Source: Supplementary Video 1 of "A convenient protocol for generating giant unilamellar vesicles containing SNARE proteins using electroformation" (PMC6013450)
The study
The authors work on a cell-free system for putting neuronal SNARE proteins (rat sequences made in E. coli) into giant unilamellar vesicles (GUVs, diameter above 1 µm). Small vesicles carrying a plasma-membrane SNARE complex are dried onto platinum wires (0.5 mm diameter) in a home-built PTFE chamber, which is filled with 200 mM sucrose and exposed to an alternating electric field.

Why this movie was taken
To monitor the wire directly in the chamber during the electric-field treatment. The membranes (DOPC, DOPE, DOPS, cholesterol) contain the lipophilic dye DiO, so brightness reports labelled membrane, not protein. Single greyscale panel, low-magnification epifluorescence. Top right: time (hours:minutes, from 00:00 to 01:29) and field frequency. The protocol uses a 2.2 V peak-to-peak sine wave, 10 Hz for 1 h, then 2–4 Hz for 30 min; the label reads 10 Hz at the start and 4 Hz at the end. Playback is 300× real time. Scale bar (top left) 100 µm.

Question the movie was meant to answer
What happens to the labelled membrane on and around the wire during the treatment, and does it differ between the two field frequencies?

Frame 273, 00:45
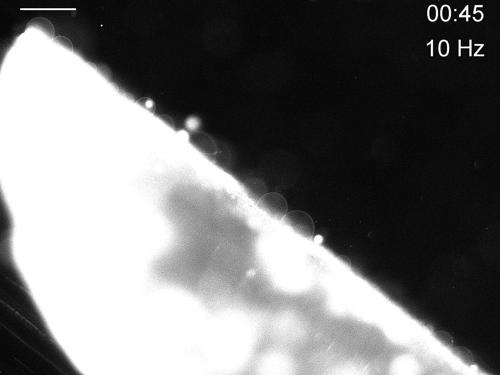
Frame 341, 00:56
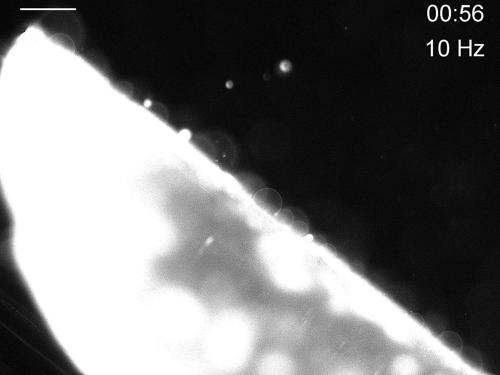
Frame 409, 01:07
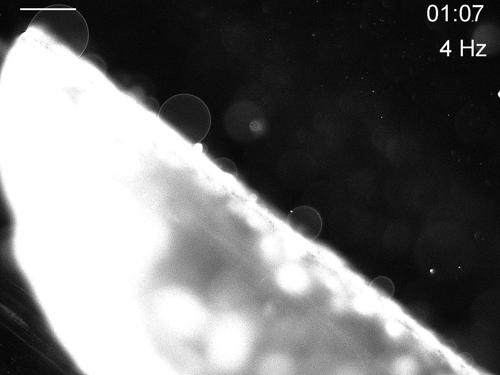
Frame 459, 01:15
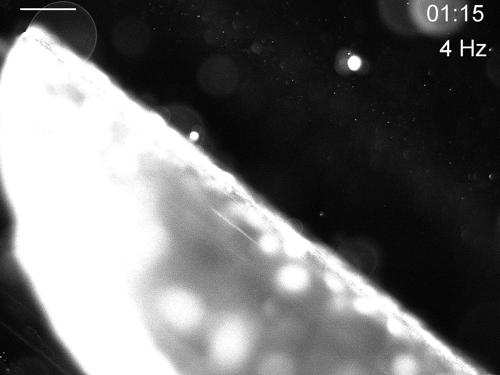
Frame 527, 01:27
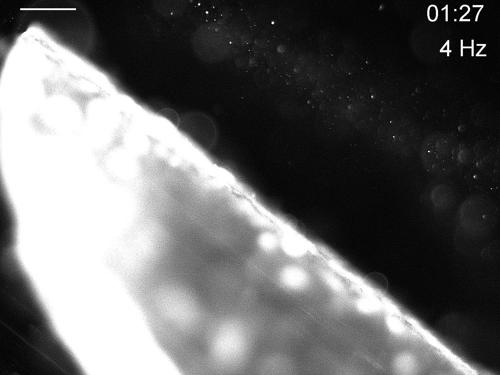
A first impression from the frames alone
Vesicles that had held their places become mobile and leave the edge within about half a minute of the switch from 10 to 4 Hz. Frames and notes: blisters stationary for over ten minutes start sliding in both directions and vanishing at the label change (00:59). About two thirds of the outgrowth signal is lost in five minutes and a thin-walled vesicle floats free by 01:02. Known: lower frequency is used at the end of electroformation to help detachment. Inference: so sharp an onset suggests that adhesion or necks were already near failure and that a larger excursion per field cycle broke them, as opposed to gradual growth reaching a limit. Release also occurred at 10 Hz, so 4 Hz may raise a rate and not start a new process.

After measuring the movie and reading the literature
Lowering field frequency sets wire-bound vesicles moving
On one wire, at one switch of the alternating field from 10 to 4 cycles per second, giant membrane bubbles far from the wire tip that had sat still for minutes began to shift within about ten seconds, and most had left their places at the visible edge about five minutes later, though few were actually seen floating free.

What cannot be tested comes first. There is one wire, one switch, no constant-frequency or sham control and no second movie, so cause rests on timing alone; frames 10 s apart cannot show the mechanism.

Giant vesicles grown on a platinum wire are usually loosened at the end by lowering the field frequency. The first reader said that vesicles long fixed in place became mobile and left the edge at the 10-to-4 Hz step. Far from the tip, this is what the pixels show.

Vesicle outlines there held steady tracks and broke into short, wandering ones at the switch. Frame-to-frame similarity fell from 0.90-0.98 to 0.57 at frame 360, one frame before the label changes. In the 30 frames before, 0 of 4 far and 0 of 5 mid patches shifted; in the 30 after, 4 of 4 and 4 of 5 did. Near the tip there was little contrast: 5 of 7 patches moved before and 6 of 7 after. The wire did not shift, and the one floating particle tracked through the switch kept its speed.

Loss was slower than motion. Far signal was 28.8 before, 28.0 about forty seconds after and 9.8 at five minutes, then partly recovered. By eye, 9 of 11 legible vesicles had left their places by frame 389 and 2 stayed; in the mid-far view 0 of 5 stayed, against 5 of 6 over the preceding 34 frames. Only 1 was seen lifting into solution. Others blurred or slipped behind the wire, and the free vesicle the reader cited came in from the right border.

Some evidence points the other way. Near the tip the steepest loss came earlier, at 10 Hz. A mid-wire stretch holding a bright bead was already changing from about frame 330, two vesicles changed just before the switch, and a motion burst of similar size occurs later at 4 Hz.

I think the frequency change is the likely cause, raising the rate of a process already present. Stronger forcing per cycle is plausible, since lipid vibration is visible at 2 Hz and barely so at 10 pulses per second, but here it is inference. Weak necks or failing adhesion are untested.

The authors intended this: they name a 2-4 Hz detachment phase, cite this video and show the decline in Fig. 3b, where some outlines remain at 90 minutes. A review lists the same step. Only the time course is left as new, from one wire.

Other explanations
1. Frequency change, any force: about 70% in all (above).
2. Switching transient (interrupted output, phase or amplitude jump). For: the first jump is at frame 360, before the label. Against: far mobility stays raised for 30 min. The generator is PC-programmed over USB (Fig. 1c), so no hand need touch the chamber. About 10%; untested.
3. Coincidental ripening or growth limit at 60 min. For: growth had levelled off (mid+far signal 36.6 at frame 340, 36.5 at 355), the bead stretch was already changing from about frame 330, and two vesicles changed at frames 354-358. Against: far and mid patches start within a frame or two of the switch after 0 of 4 and 0 of 5 moved in the previous 30 frames. About 12%.
4. Mechanical disturbance or bulk flow. Against: static registration; one particle crosses at steady speed; vesicles shift both ways. For: too few particles (6-13 steps per bin) to exclude a local near-wire flow. About 4%.
5. Refocus, scaling or bleaching. For: vesicle and scratch sharpness vary. Against: free-solution intensity 12.6 -> 12.5 across the switch, and wire patch 145.9 -> 140.4 over frames 356-380, far less than the fringe loss. About 4%.

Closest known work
NEAREST: the source itself, PMC6013450 (opened): the same movie, presented as low-frequency detachment, without kinetics. Next, PMC8622294 (review, passages opened): a step in which 'the frequency is reduced in order to promote vesicle fusion and detachment from the electrodes'; no onset timing in those passages. LEFT AS NEW: only the time course on one wire (shifting within about 10 s, loss over about 5 min, few seen to float free).
PMC4021930 (passages opened): lipid vibrates with the field at 2 Hz, barely at 10 pulses/s; ITO electrodes, formation index, not release after a step.
PMC6190065 (passages opened): electro-osmotic load and frequency-dependent yield, kHz range, no step down.
PMC3188570 (passages opened): protein GUVs on platinum wires, 10 Hz; no detachment step in those passages.
PMC9364335 (passages opened): steps at 500 Hz; no low-frequency step there.

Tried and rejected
A straight-edge fit drifted because of glare; replaced by a fixed wire line with local edge height. Patch correlation <0.8 was nearly zero even where vesicles visibly moved, so patch shifts were used. Overlapping patches inflate N, so non-overlapping counts were added. In a check the far zone (s 270-540) showed low 2-min correlation (0.30) already before the switch; this came mainly from the bright-bead stretch (-0.02 there; 0.62 in the far zone and 0.90 in the mid zone without it) and is kept as counter-evidence. Bulk-flow medians around the switch rest on 6-13 steps per bin and mix slow near-wire detections, so apparent slowing is not claimed. The frame-498 burst (step 43 against 48 at frame 360) shows that the size of the step is not unique. The by-eye fate count (11 vesicles) is limited because vesicles pass behind saturated wire and identities blur over 5 min.

